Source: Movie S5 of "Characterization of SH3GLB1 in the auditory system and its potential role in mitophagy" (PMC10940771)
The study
The authors map Sh3glb1 protein in the mouse cochlea and knock down sh3glb1a in zebrafish with antisense morpholinos injected at the one-cell stage, then examine the ear, lateral line, blood vessels, heart and muscle.

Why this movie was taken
It is part of the examination of circulation, in a set with a control and a second morpholino (ATG-MO, which blocks translation). E4I4-MO is designed to block correct splicing of exon 4. A single bright-field view of a live embryo is shown, with no fluorescent marker visible; dark patches are natural pigment. The exact age, frame interval and scale are not given for the movie. Many frames are repeats.

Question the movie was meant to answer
What does blood circulation in the caudal vein look like in an embryo given this morpholino?

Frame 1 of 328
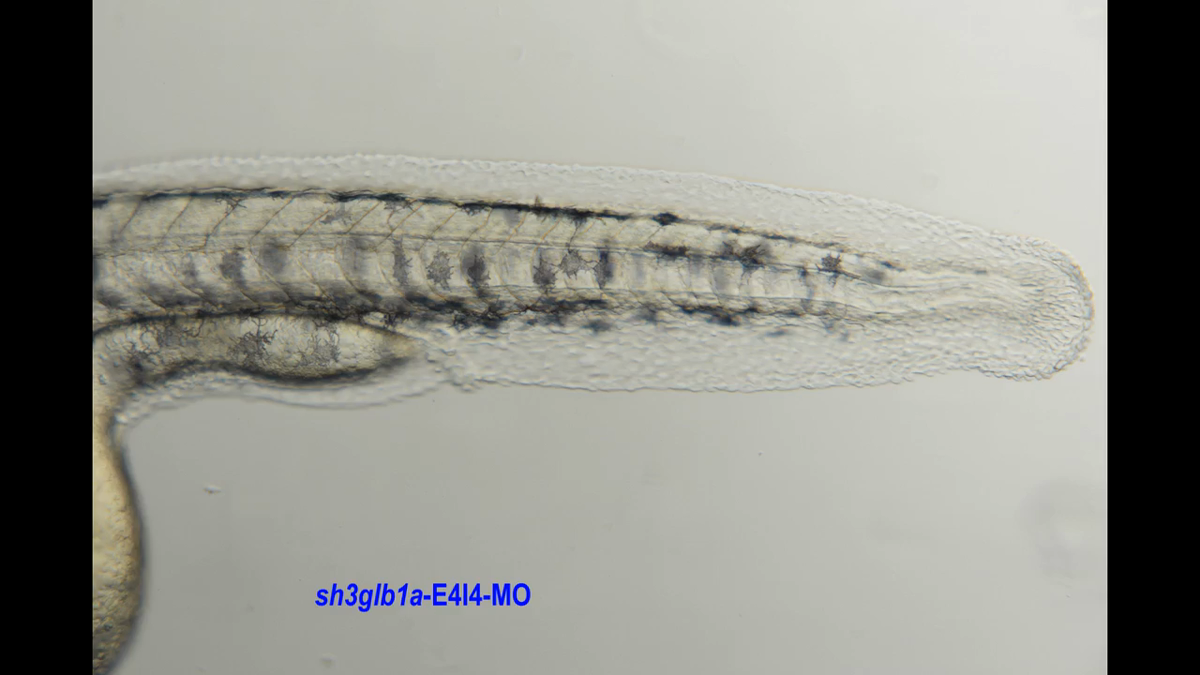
The tail of this zebrafish embryo is a closed loop for blood. In normal embryos the heart drives red cells back along the dorsal aorta, just under the notochord; within the segmented tail they turn into the caudal vein below it and return toward the heart, pulsing in the artery and running more smoothly in the vein. The E4I4 morpholino should reduce Sh3glb1a, whose mammalian relative (Bif-1, or endophilin B1) bends membranes and acts in autophagy and mitochondrial turnover. The test is whether venous return persists. Weak return could come from the heart, from vessel walls or from scarce blood cells, so flow alone cannot name the damaged tissue.

The embryo has built its basic trunk and tail: oblique boundaries separate the muscle segments, yolk remains as a food store, and an epidermal fin fold surrounds the tail. The axis is nearly straight, but the notochord undulates toward the tail tip. Branched melanophores have settled along the dorsal and ventral stripes and over the yolk extension, suggesting roughly two days of development; many also sit on the flank beside the notochord. The main venous channel should run along the lower edge of the tail tissue, below the ventral pigment stripe; in the study's control it lies there largely clear of melanin. A single frame cannot show whether blood is moving.

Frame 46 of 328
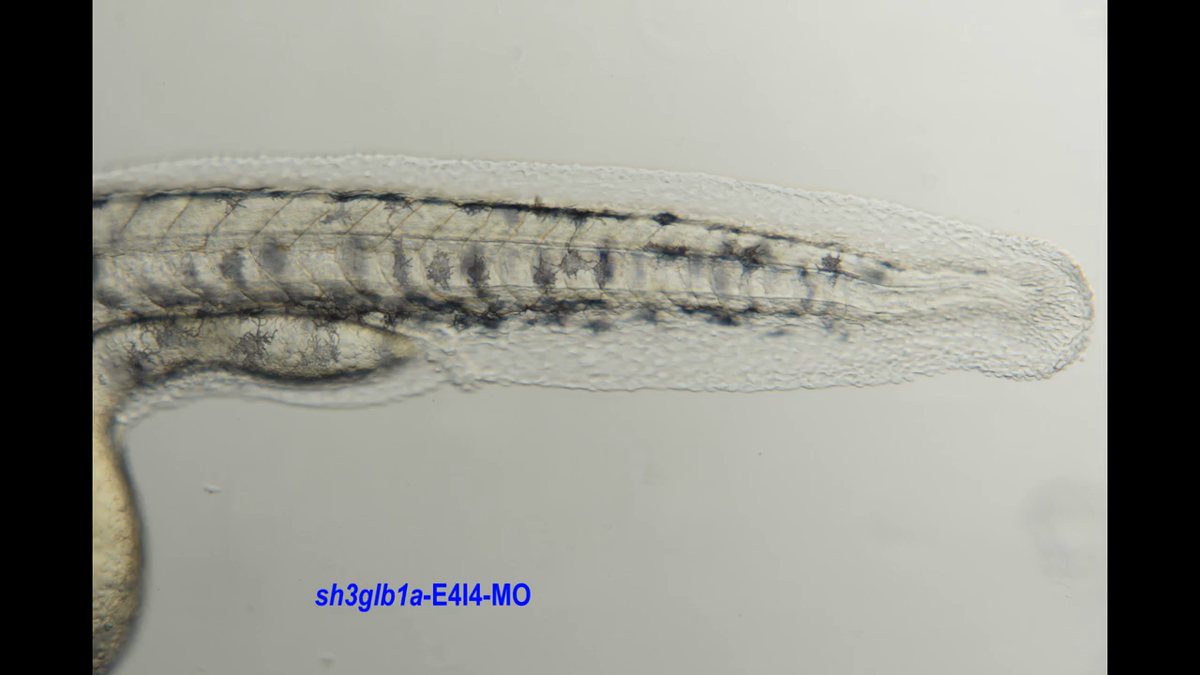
The embryo shows no venous return over this interval: no blood cell or group of cells moves along the ventral tail toward the heart, and the tissue along the artery and vein changes no more than the muscle beside it. The muscle segments, fin fold and branched melanophores also hold their positions, so the tail muscle made no visible contraction that would hide or mimic flow. Anaesthesia could explain that stillness, though it is not stated here.

In the study's control embryo, filmed in a similar view, crowded red cells make the artery and caudal vein shimmer, changing more than ten times as much as the neighbouring muscle. Magnification and repeated frames therefore do not explain the quiet here. Flow is absent or far below the control's, probably from a poor heartbeat, a poorly open vessel or reduced blood formation. It does not yet show complete arrest: melanin covers part of the vein's course, and a rare cell or clear plasma could still pass.

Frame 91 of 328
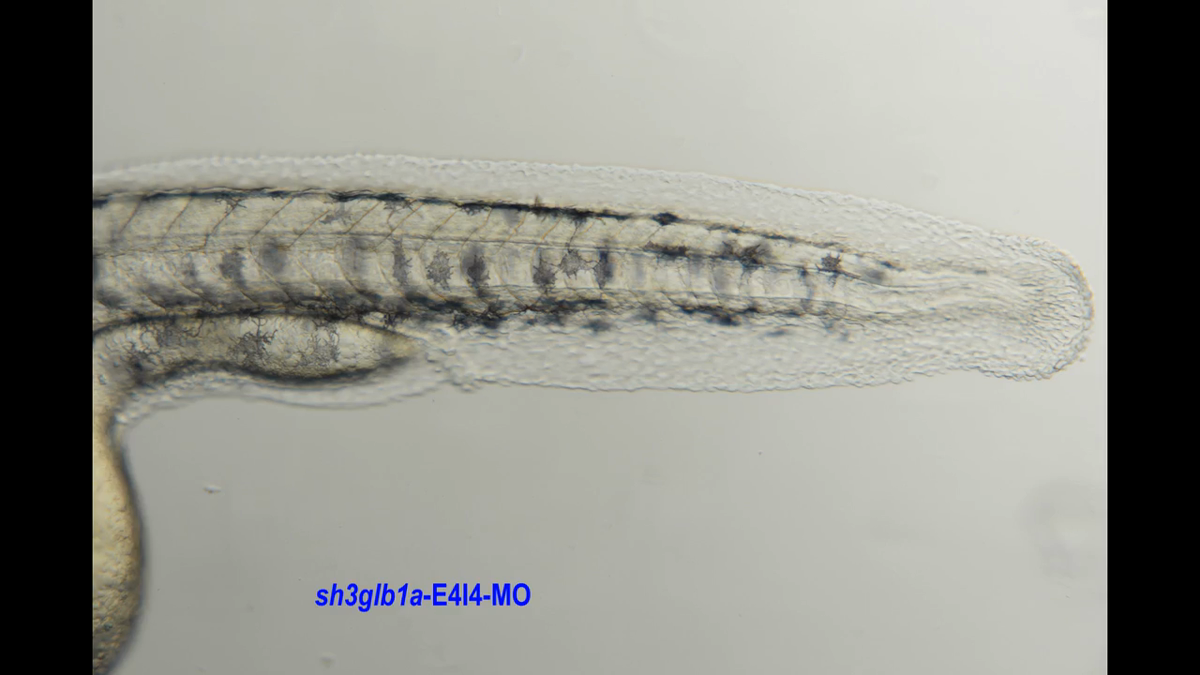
The embryo again shows no venous return: no cell or cluster moves forward along the ventral tail, and the artery's course under the notochord shows no pulse either. In the control, the artery, vein and even the thin vessels between muscle segments flicker, and every newly recorded image brings a different pattern of cells, so fast, steady flow would not escape notice here. The silence on the arterial side means the fault is not confined to visible return through the vein; blood is hardly entering the tail, or contains few cells. No growing pool of red cells appears, but a blocked vein need not produce one if back-pressure stops arterial inflow.

The tail tissue does not appear to be dying: the muscle segments stay clear with sharp boundaries, and the fin fold stays transparent, though its margin is finely scalloped. That does not argue against poor circulation, because embryos this small receive oxygen by passive diffusion, and mutants without a heartbeat survive for several days (PMC7969590). Clear tissue therefore cannot be taken as evidence that blood is flowing.

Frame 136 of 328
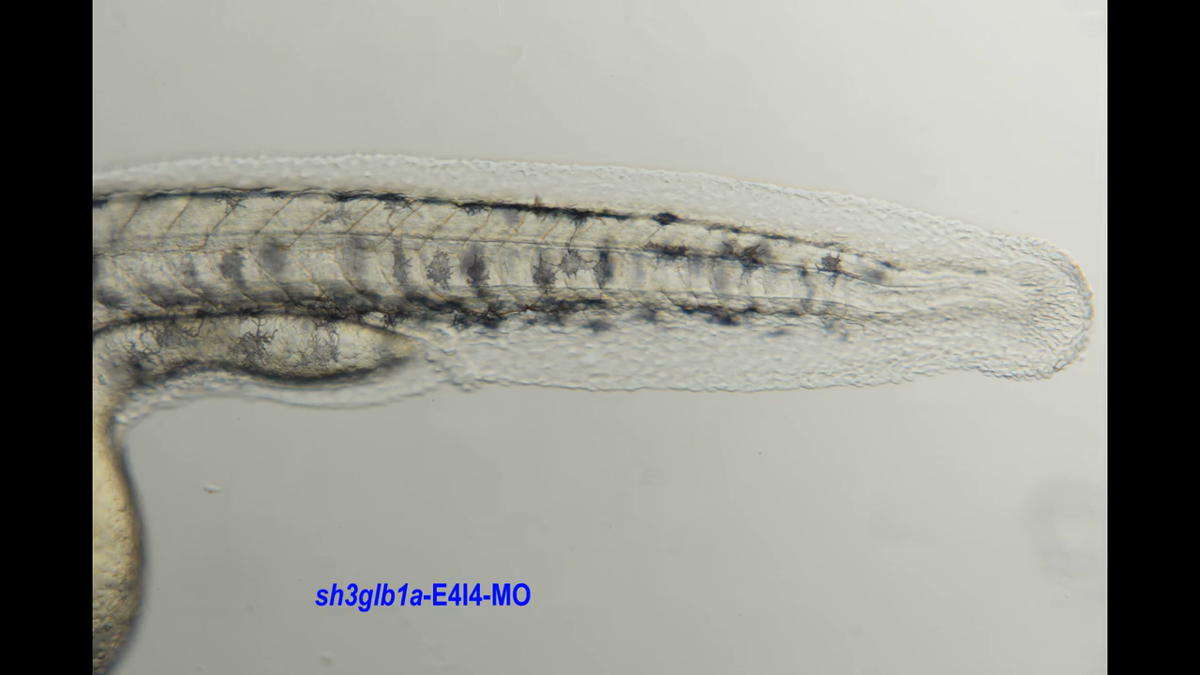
The embryo shows no visible change in its circulation: I still cannot follow any blood cell along the ventral tail, and none can be seen crossing above the end of the yolk extension, where the caudal vein normally continues into the posterior cardinal vein. In the control, blood can be seen changing along that same stretch despite the pigment. The surrounding muscle segments and melanophores also stay in place, so body movement is not masking an obvious stream of cells.

The quiet tail does not by itself point to the heart. In embryos lacking the enzyme ATXb, blood cells moved slowly through malformed tail veins and did not reach the tail although the heart rate was comparable to wild type (PMC8564058). Weak pumping, a closed or misconnected vessel and scarce red cells therefore all remain possible. This interval adds support for little or no venous return, but not proof of complete arrest, since melanin could hide a rare cell.

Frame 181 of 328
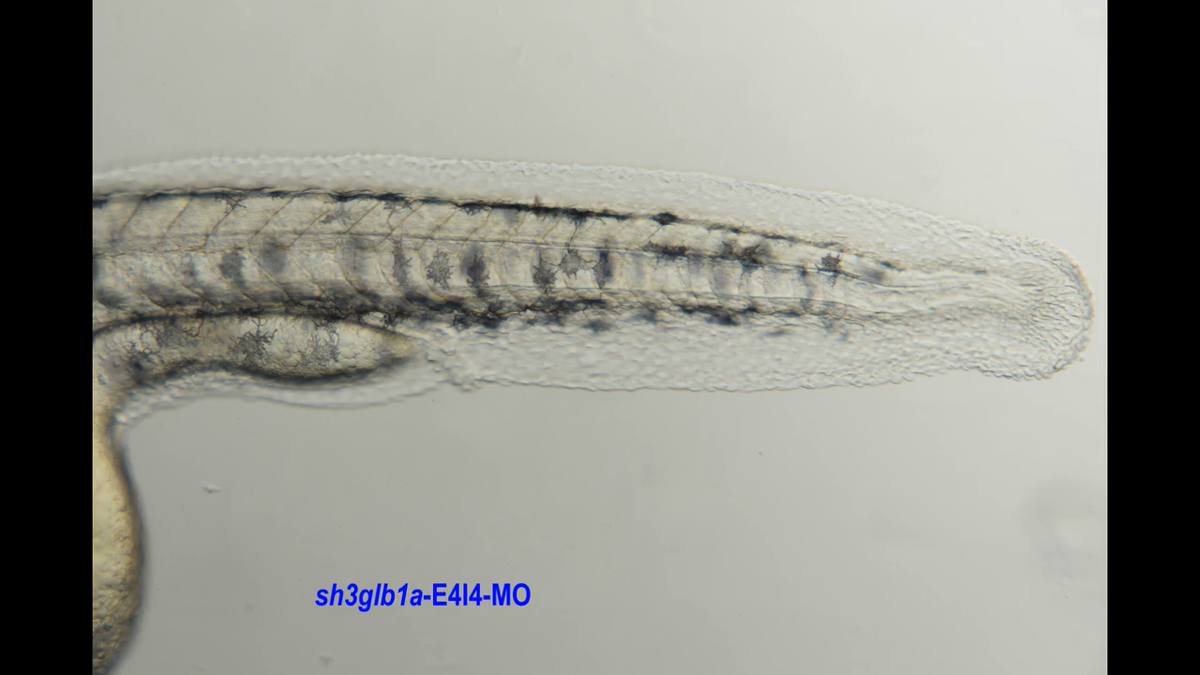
The embryo again shows no blood flow that I can follow. No cell advances along the ventral tail or through the stretch above the yolk extension, where the posterior cardinal vein should carry blood toward the heart. Small differences in texture there do not build into movement in one direction, so they are not evidence of venous return.

The melanophores keep the same branched outlines, with no visible shift of pigment within them. Zebrafish melanophores typically take minutes to gather or spread their melanin, so this fits a short recording as well as a steady pigment state, and says nothing about perfusion.

Persistently absent visible flow is consistent with impaired circulation in this morphant, but this interval adds little new evidence. The heart is out of view, so weak pumping cannot be separated from a closed vessel or too few red cells, and sparse or hidden flow remains possible.

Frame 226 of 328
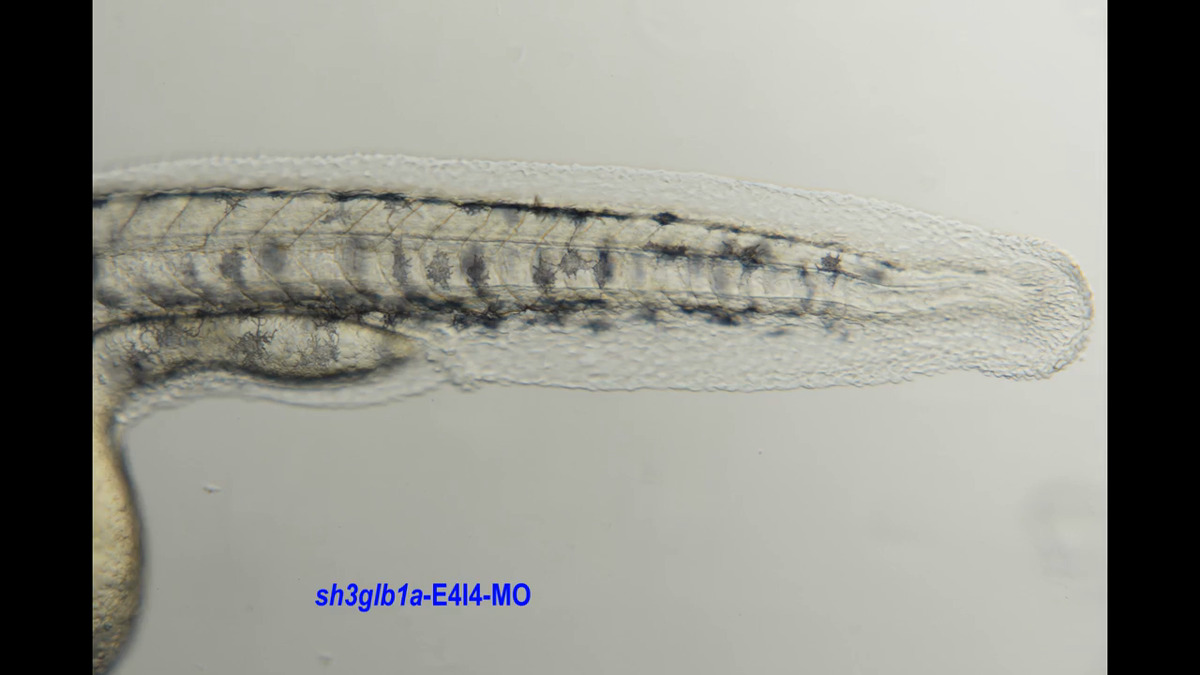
The embryo still shows no blood movement that I can follow. No cell travels along the ventral tail or above the yolk extension, and the tissue between the notochord and the yolk extension stays in place, with no visible rhythmic nudge. That stillness says little about the pulse: in the control, the notochord and muscle above a busy artery are not visibly nudged either. The moving red cells are the useful sign, and they are what is missing here.

This interval therefore repeats the earlier result without narrowing its cause. If Sh3glb1a loss is responsible, poor mitochondrial turnover in energy-demanding heart muscle is one possible route to weak output, but that is a guess: neither mitochondria nor the heart is visible here. In the study's heart movie of an embryo given the same morpholino, the heart region still moves inside a swollen, fluid-filled cavity, so weak pumping is plausible without complete cardiac arrest, though that may be a different embryo. A direct effect on vessels or blood cells, or an off-target morpholino effect, would look the same in this view.

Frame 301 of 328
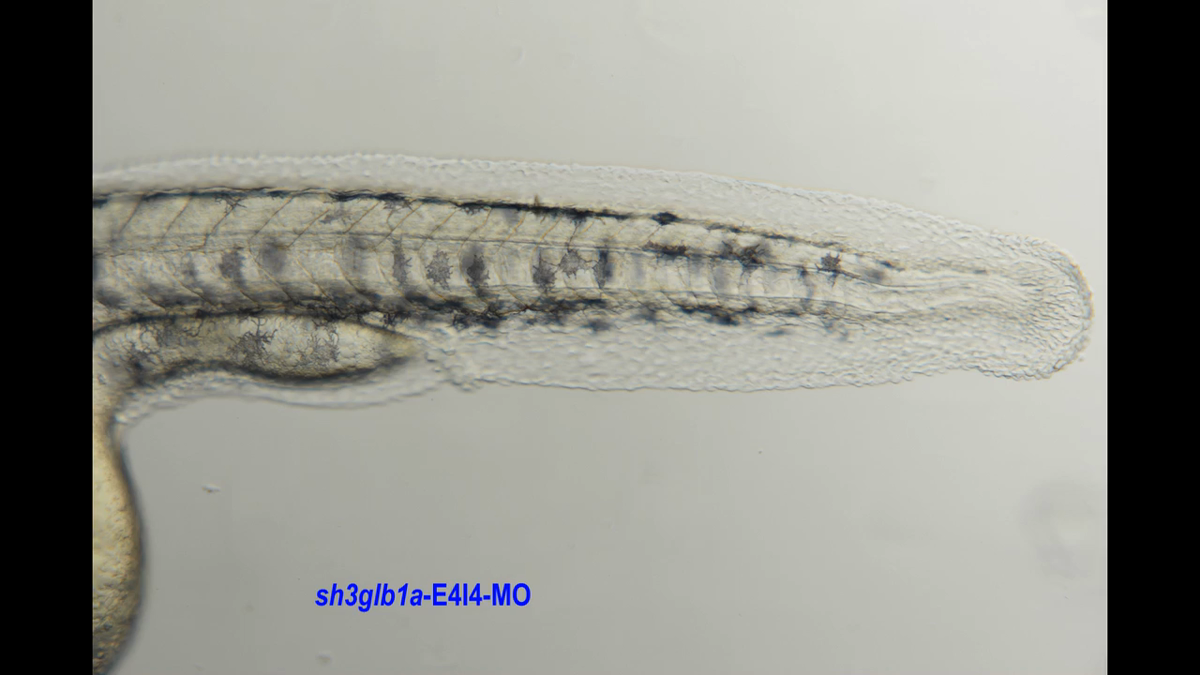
The embryo still shows no venous return that I can follow: no blood cell or cluster advances along the ventral tail or above the yolk extension, and muscle segments and melanophores hold their places. Near the end of the recording, the finding remains the same, with no detectable flow and no sign of a late restart.

At about this age, normal embryos have a plexus of venous channels beneath the tail artery, where blood stem cells begin to lodge. In the control this bed hangs below the ventral pigment, and just behind the yolk extension the tissue under the notochord is nearly two notochord widths deep. Here it is only about one width deep, and I cannot make out open, cell-filled channels between the muscle and the ventral fin. The plexus is probably collapsed or poorly formed. That could cause the missing flow or follow from it, since plexus formation itself depends partly on blood flow (PMC8564058). An endothelial reporter would show whether the vessels are present, a red-cell reporter whether cells are in them, and a view of the heart whether it drives blood. The study's ATG-morpholino tail movie likewise shows no detectable stream, which supports a shared effect; mRNA rescue would strengthen the link to Sh3glb1a.

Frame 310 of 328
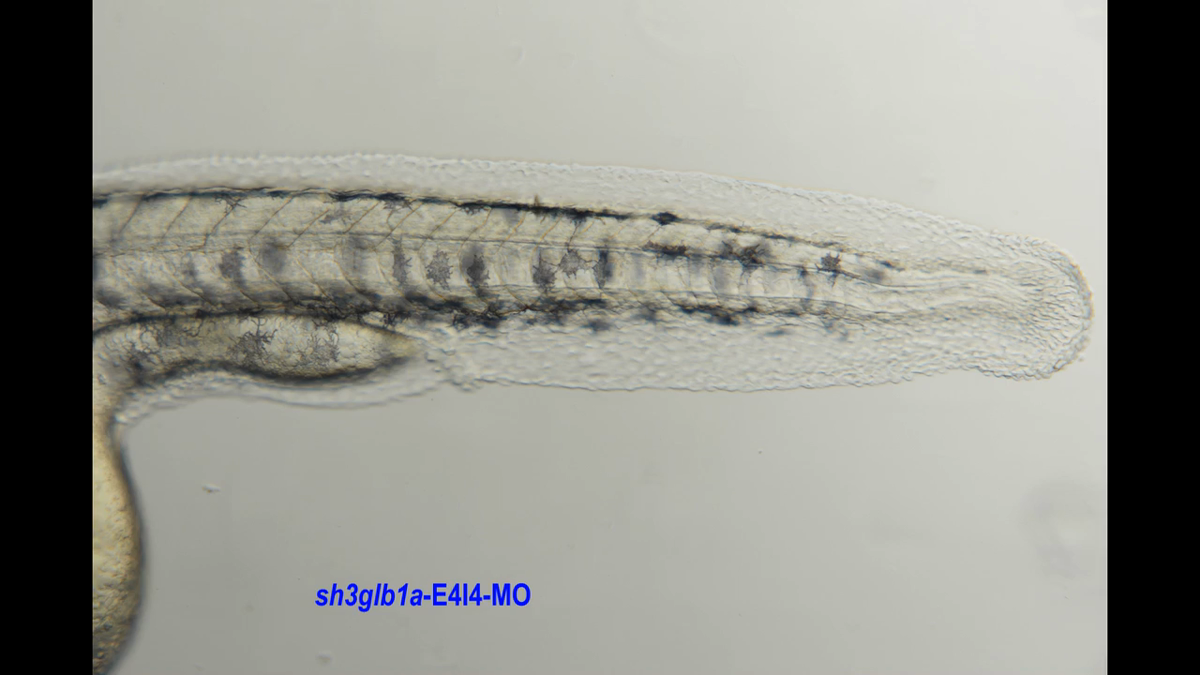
The embryo shows no blood cell turning from artery to vein anywhere in the far tail. In the control this turn lies within the segmented tail, near the last ventral melanophores and well short of the tip. Pigment is sparse there in this embryo too, so it is a weaker excuse for missing a stream of cells. The empty tip beyond it says little, because blood need not reach it. This interval is very short, but the control's artery and vein change visibly over the same span while this tail stays fixed, which again supports little or no flow.

The fin margin remains finely scalloped, with skin cells apparently bulging outward and a shallow notch in the ventral fin near the tip, and the notochord undulates as it enters the tip. The parts of the control that are in view have a smoother fin edge and a straighter notochord, although its extreme tip is out of view. These features might reflect epidermal stress, disturbed axial growth or general morpholino toxicity, and oblique lighting could exaggerate the skin relief. With one embryo and no rescue, neither they nor the poor flow can be assigned specifically to Sh3glb1a loss.

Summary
A zebrafish embryo's tail normally works as a blood loop: the heart drives red cells back through the dorsal aorta, and they return forward through the caudal vein. In this E4I4 morphant no blood moves detectably around that loop in any of the 328 frames. The courses of the artery and vein change no more than the muscle beside them. In the study's control, filmed in a similar view, the artery and vein change more than ten times as much as muscle, and even the thin intersegmental vessels flicker. No pool of red cells grew and no late restart appeared. The frame interval is unknown, so the duration in seconds cannot be given.

The tail's basic architecture was present and stable: segmented muscle, transparent fin fold, branched melanophores and remaining yolk. The axis is nearly straight, but the notochord undulates near the tip. Such small embryos receive oxygen by diffusion (PMC7969590), so healthy-looking tissue need not mean flowing blood. Weak pumping, closed or poorly formed vessels and scarce red cells all remain possible, because the heart is out of view and the vessel walls are unlabelled.

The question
In this embryo, caudal vein circulation is absent or too sparse to detect, and so is arterial inflow. The movie answers the question well for this one embryo. The control's stream is obvious at a similar scale and through similarly repeated frames, so sampling and resolution do not explain the difference; melanin could hide only a rare cell, and clear plasma flow would be invisible. The ATG morphant's tail likewise shows no detectable stream, which supports a shared effect of the two morpholinos. In the study's E4I4 heart movie the heart region still moves within a swollen cavity, so weak output is plausible without complete cardiac arrest, although that may be another embryo. The movie cannot identify the failing tissue, and without rescue it cannot firmly tie the defect to Sh3glb1a.

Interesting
First, many melanophores lie on the flank beside the notochord: pigment covers about 15% of that band behind the yolk extension, against about 7% in the ATG morphant and under 1% in the control. These neural-crest cells may still be migrating, which could mean delayed development or disturbed migration. Confidence is high in their position, moderate in a difference from one embryo each, and low in the cause. Stage-matched controls and tracking of a pigment-cell reporter would test this.

Second, the tissue below the notochord just behind the yolk extension is about one notochord width deep, against nearly two in the control, where the venous plexus fills it. The plexus is probably collapsed or poorly formed, as a cause or a result of missing flow. Confidence is moderate, because melanin overlies part of it. Endothelial and red-cell reporters in pigment-blocked embryos, with heart imaging, would separate these possibilities.

Third, the fin margin is finely scalloped, the ventral fin has a shallow notch near the tip, and the end of the notochord undulates. This may reflect epidermal stress, altered growth of the fin and axis, or morpholino toxicity. Confidence is moderate in the shape, low in the cause, since lighting exaggerates skin relief and the control's tip is out of view. Epidermal membrane and cell-death labels, p53 activity, mRNA rescue and a genetic mutant would help.

